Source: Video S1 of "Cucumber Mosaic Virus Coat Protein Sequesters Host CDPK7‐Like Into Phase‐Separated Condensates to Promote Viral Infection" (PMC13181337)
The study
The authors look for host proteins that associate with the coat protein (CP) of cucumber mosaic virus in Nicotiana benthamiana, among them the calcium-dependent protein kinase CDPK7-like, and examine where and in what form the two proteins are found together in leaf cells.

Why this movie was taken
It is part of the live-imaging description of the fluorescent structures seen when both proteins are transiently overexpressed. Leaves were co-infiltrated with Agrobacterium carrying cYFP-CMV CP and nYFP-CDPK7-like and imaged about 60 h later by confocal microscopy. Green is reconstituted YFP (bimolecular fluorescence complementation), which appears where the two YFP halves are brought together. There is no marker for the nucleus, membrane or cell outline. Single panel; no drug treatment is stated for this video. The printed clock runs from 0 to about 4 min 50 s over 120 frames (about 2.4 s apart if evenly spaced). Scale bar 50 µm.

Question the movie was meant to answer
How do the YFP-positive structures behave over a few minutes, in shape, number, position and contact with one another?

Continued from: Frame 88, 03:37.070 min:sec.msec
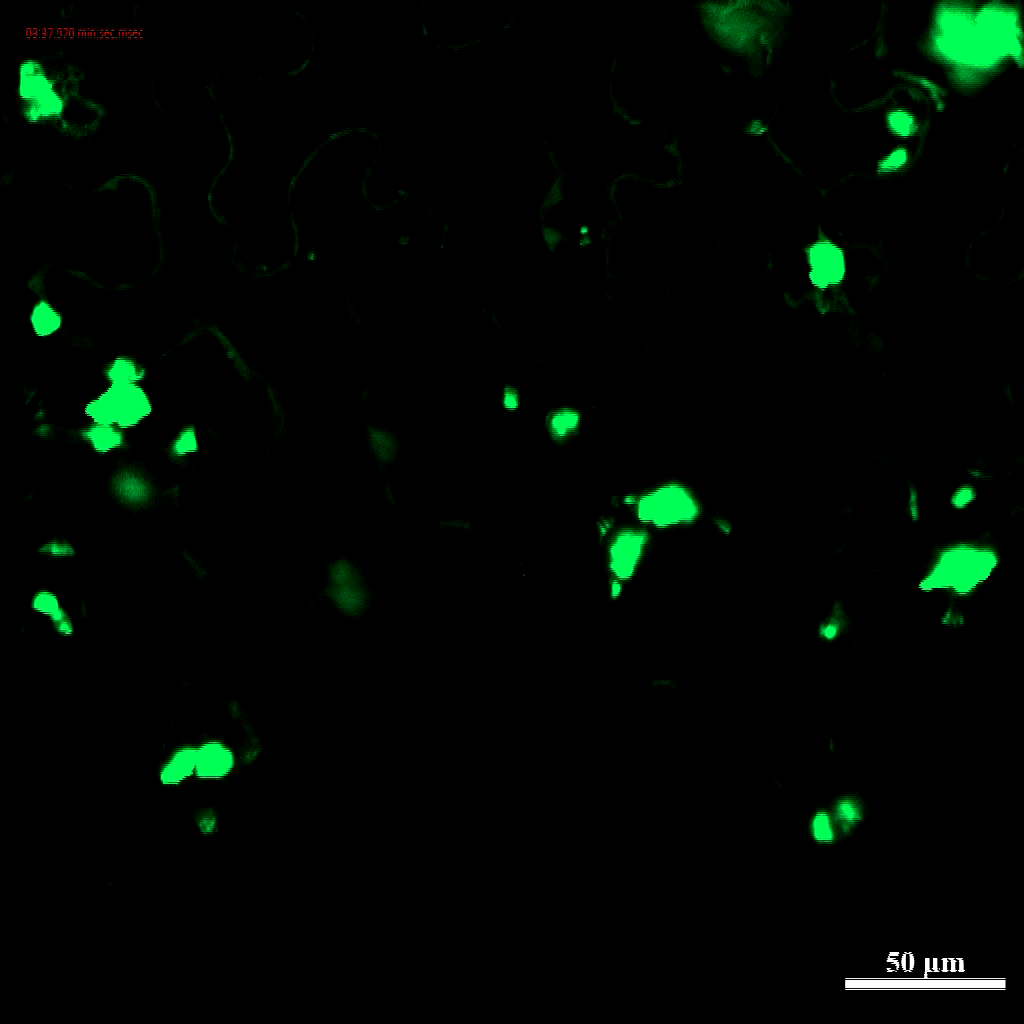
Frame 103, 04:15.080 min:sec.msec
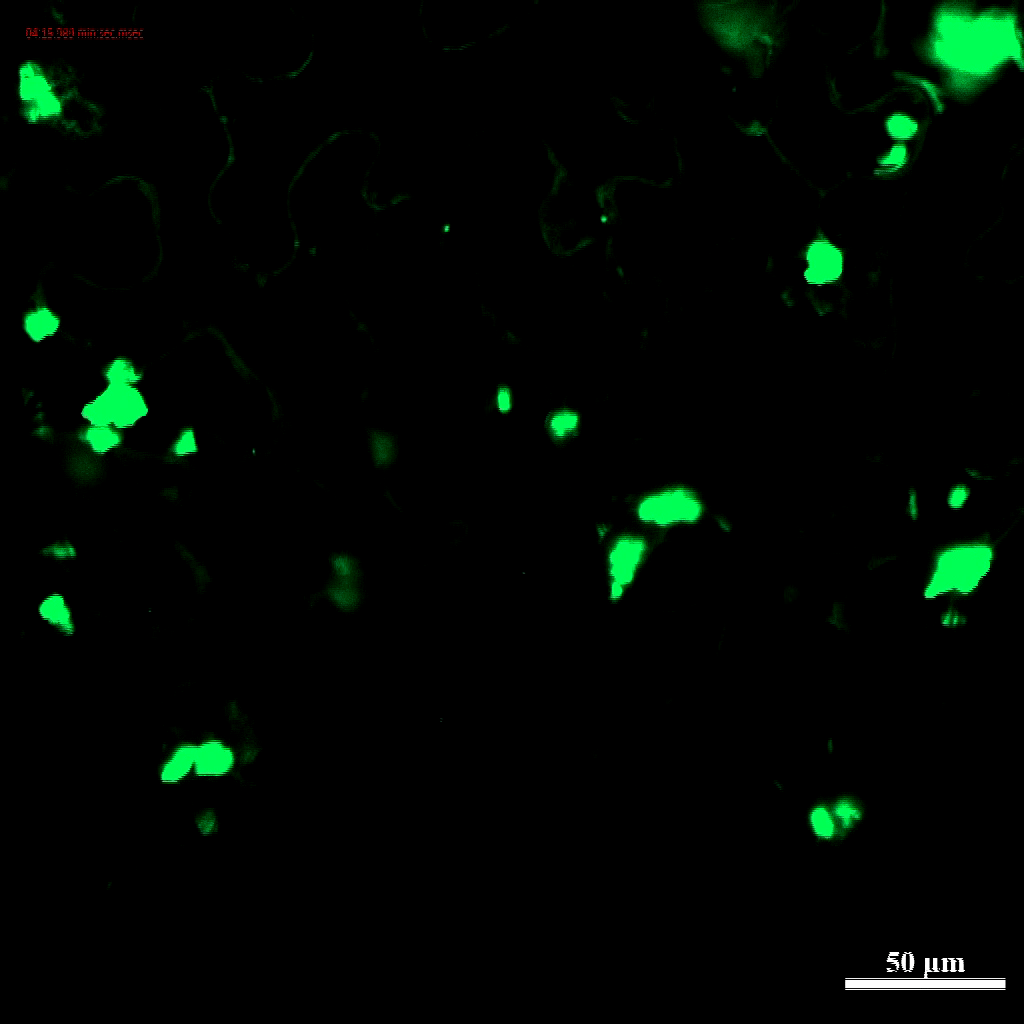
Complexes are moving into contact more than out of it now, but only some boundaries disappear. The bead beneath the lower central mass, which had kept its outline since about 1:23, touches it and joins as one tapered end within roughly 15 s. The brightest part of the neck is under 1 µm wide at first and about 2 µm by now, thinning once on the way. Slow fusion of a viscous material fits, as does tight packing or a tilt that hides the junction in saturated signal. At far left, the small bead is drawn back against its head, making one wedge; that group has joined and separated before, so this is weak evidence of blending. In the lower-right pair, the left member broadens toward its partner. The smooth pair is still bridged above and cleft below, and the aggregate beside the largest cluster stays compact.

Streaming stays uneven. The blurred body travels about 15 µm past the largest cluster in the first 15–20 s, then stalls beneath it while dimming. A small body on the right shifts slightly and fades over about 10 s, more likely leaving focus than dissolving. The anchored masses barely move.

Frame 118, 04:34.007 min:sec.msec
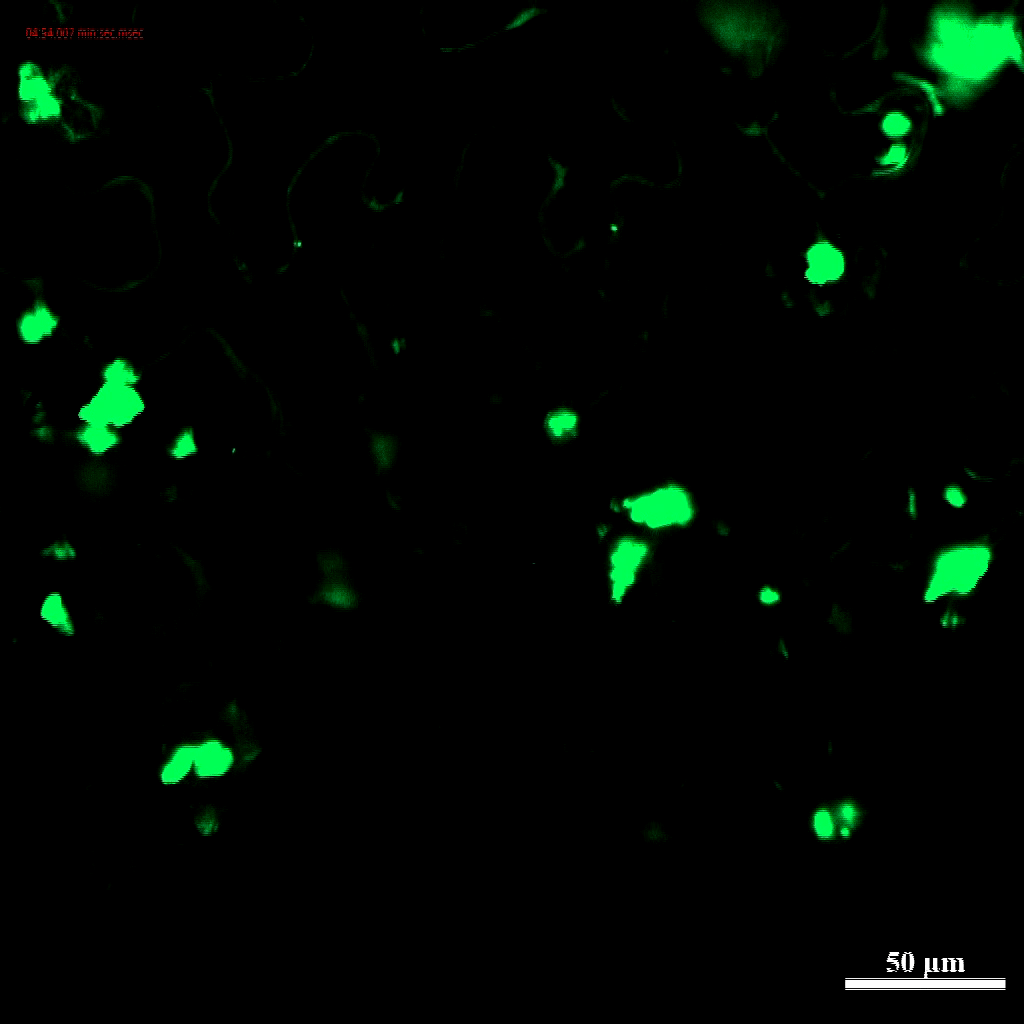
The bodies keep swapping between contact and separation, while cytoplasmic motion moves others through the optical plane. In the lower-right pair, a small bead brightens at the lower flank of the left member, is joined to it at about 4:39, and by about 4:44 lies apart, beneath the partner. It may have been released from the left member, or a hidden bead may have come into focus. The upper central mass tilts, shifts a few micrometres and gains a small projection, possibly the small body that had come loose from the same side. The bead that joined the lower mass stays attached and its bright neck widens to about 3 µm, nearly the bead's own width, as slow fusion would produce, although the outline stays knobbly, as packed units would be. The smooth pair keeps its lower cleft.

One small body above the central masses fades within about 13 s while its compact neighbour is unchanged, and another, to the right of those masses, brightens almost in place, most likely through depth movement rather than dissolution and assembly. Below, a body brightens while nearly still, grows a thin tail, then runs about 22 µm in some 8 s, up to 4–5 µm/s, before only a dim spot remains. Streaming probably caught and stretched it, then carried it out of focus.

The frame's clock reads 4:54, making this interval about 38 s.

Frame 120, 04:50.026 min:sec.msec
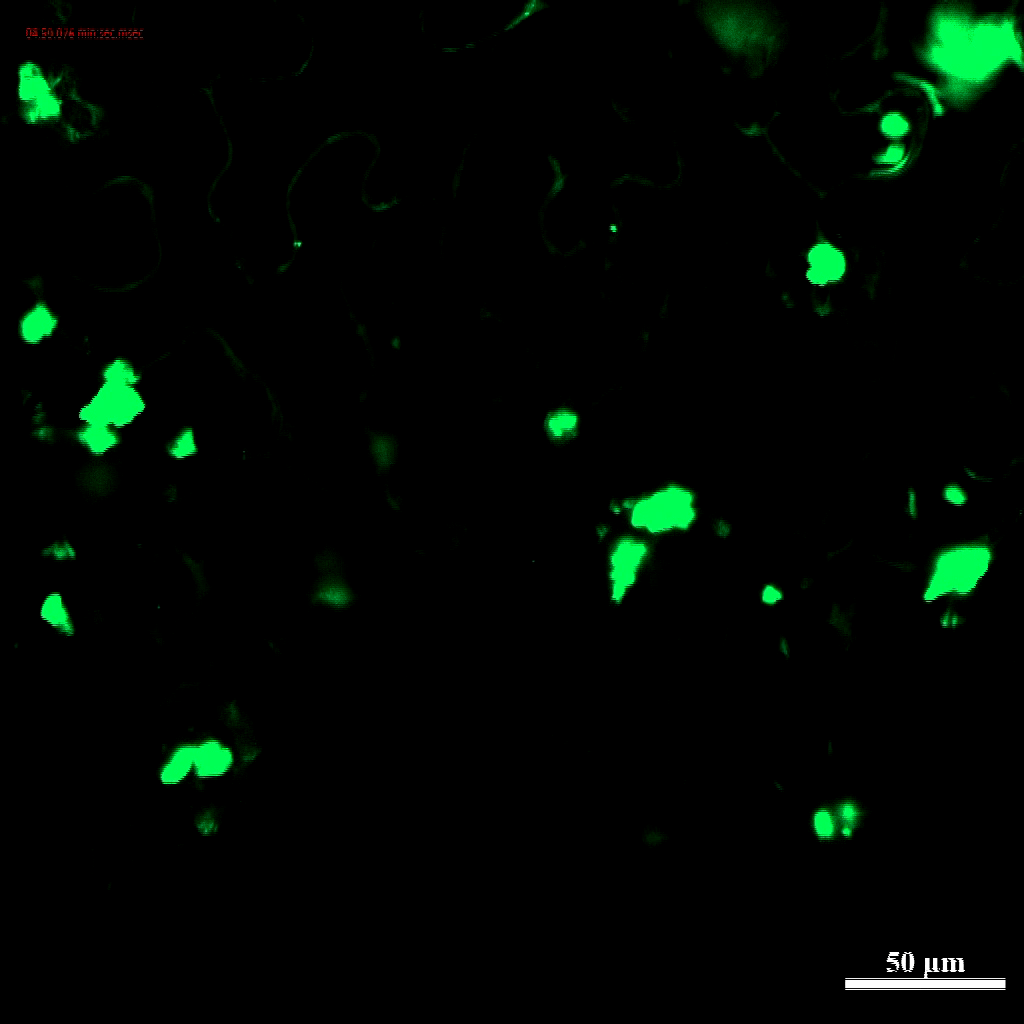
The complexes keep their arrangement over these last few seconds, so the larger bodies are stable, cohesive and mostly anchored on this timescale. The smooth pair ends bridged above and cleft below, and the bead that joined the lower central mass stays attached. The upper central mass tilts by about a micrometre, and its small projection now looks like a dim, separate bead. That suggests loose adhesion or a turn in depth, not budding. A punctum in the cytoplasm above the central masses fades, probably by leaving focus.

Across the movie, streaming carries bodies in bursts, and contacts often form and reverse. A few joins last: the bead's neck widened over a minute, and the group beside the largest cluster joined and became nearly round within about half a minute. These fit slow fusion, but saturation and changes of depth keep it from being proved, and the apparent mergers that came apart warn against trusting a shared outline. Sticky, slowly relaxing condensates or packed aggregates both fit, and membrane-bound complexes are not excluded; photobleaching recovery would test internal mobility.

The printed clock reads 4:59, making this interval about 5 s.

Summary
Leaf epidermal cells overexpressing CMV coat protein and CDPK7-like have already gathered the paired proteins into bodies when the movie opens, from puncta to masses over 20 µm. Faint signal lines the cortical cytoplasm and strands. Streaming, presumably driven by myosin on actin, carries bodies in bursts, mostly at 0.5–2 µm/s and once at 4–5 µm/s; in this species, organelles average 0.6–1.5 µm/s and a faster myosin-bound compartment about 3 µm/s (PMC4591342). Most large masses stay nearly anchored.

The largest cluster rearranges most. Its right lobe seems to merge around 1:23 but lies apart by about 2:00. Another compact body frees itself by 2:14, meets smaller bodies at about 2:37, and the group is nearly round by about 3:08. A bead forms beneath the lower central mass by 1:23, rejoins it by about 3:55 and stays, its neck widening. The smooth touching pair gains a bridge within 45 s but keeps a cleft on one side.

The complexes thus behave as cohesive units that adhere, separate, travel and in a few cases may fuse slowly. The clock runs to 4:59.

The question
Partly answered. Position and contact are clear: bodies travel in bursts, most large ones stay, and contacts form and reverse (0:30–0:50, 1:23–2:00, 3:20). Shape changes too: the lobed central body becomes a smooth oval within about 8 s, perhaps partly by turning, and the largest cluster keeps rearranging until about 2:50. Net number cannot be established, because bodies enter and leave focus; the central oval fades by about 2:15 and is probably the blurred body that reaches the largest cluster from 2:37. Fusion is likely in places but unproven: the aggregate beside the largest cluster goes from about 14 by 7 µm at 2:52 to 10 by 9 µm at 3:08, though it lengthens slightly by the end. Saturation and a single optical plane prevent a choice between slow condensates, packed aggregates and membrane-associated complexes. In a companion photobleaching movie of the same pair, a bleached body regains about 40% of its lost, clipped signal in some four minutes, so some material exchanges, slowly.

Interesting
1. Contact has different outcomes. A right-hand pair shares one outline for several seconds and parts again, the smooth pair stops at a bridge of about 5–7 µm, and the aggregate nearly rounds. Bodies may differ in viscosity or surface, or some may be divided by membrane. The outcomes are fairly secure, the cause unknown. Membrane dyes, unsaturated z-stacks and photobleaching of single joined bodies would test this.

2. Several large masses sit beside curved rims, netlike signal or converging strands. The rim by the largest cluster is almost gone by about 2:15, as the cluster shifts. Bodies may gather near nuclei or endoplasmic reticulum; confidence is low. Nuclear and ER markers with fast z-stacks would test this and show whether the rim merely left focus.

3. Size alone does not decide who moves. The central oval, 13 µm long, probably travels some 60 µm at about 1.3 µm/s, and an 8 µm body leaves the largest cluster, while masses of similar or larger size barely shift. Tethering or position outside the main streams may hold them; that is a guess. Tracking with an actin marker, latrunculin or dominant-negative myosin XI tails would test it; loss of cluster separation too would implicate cytoskeletal forces.

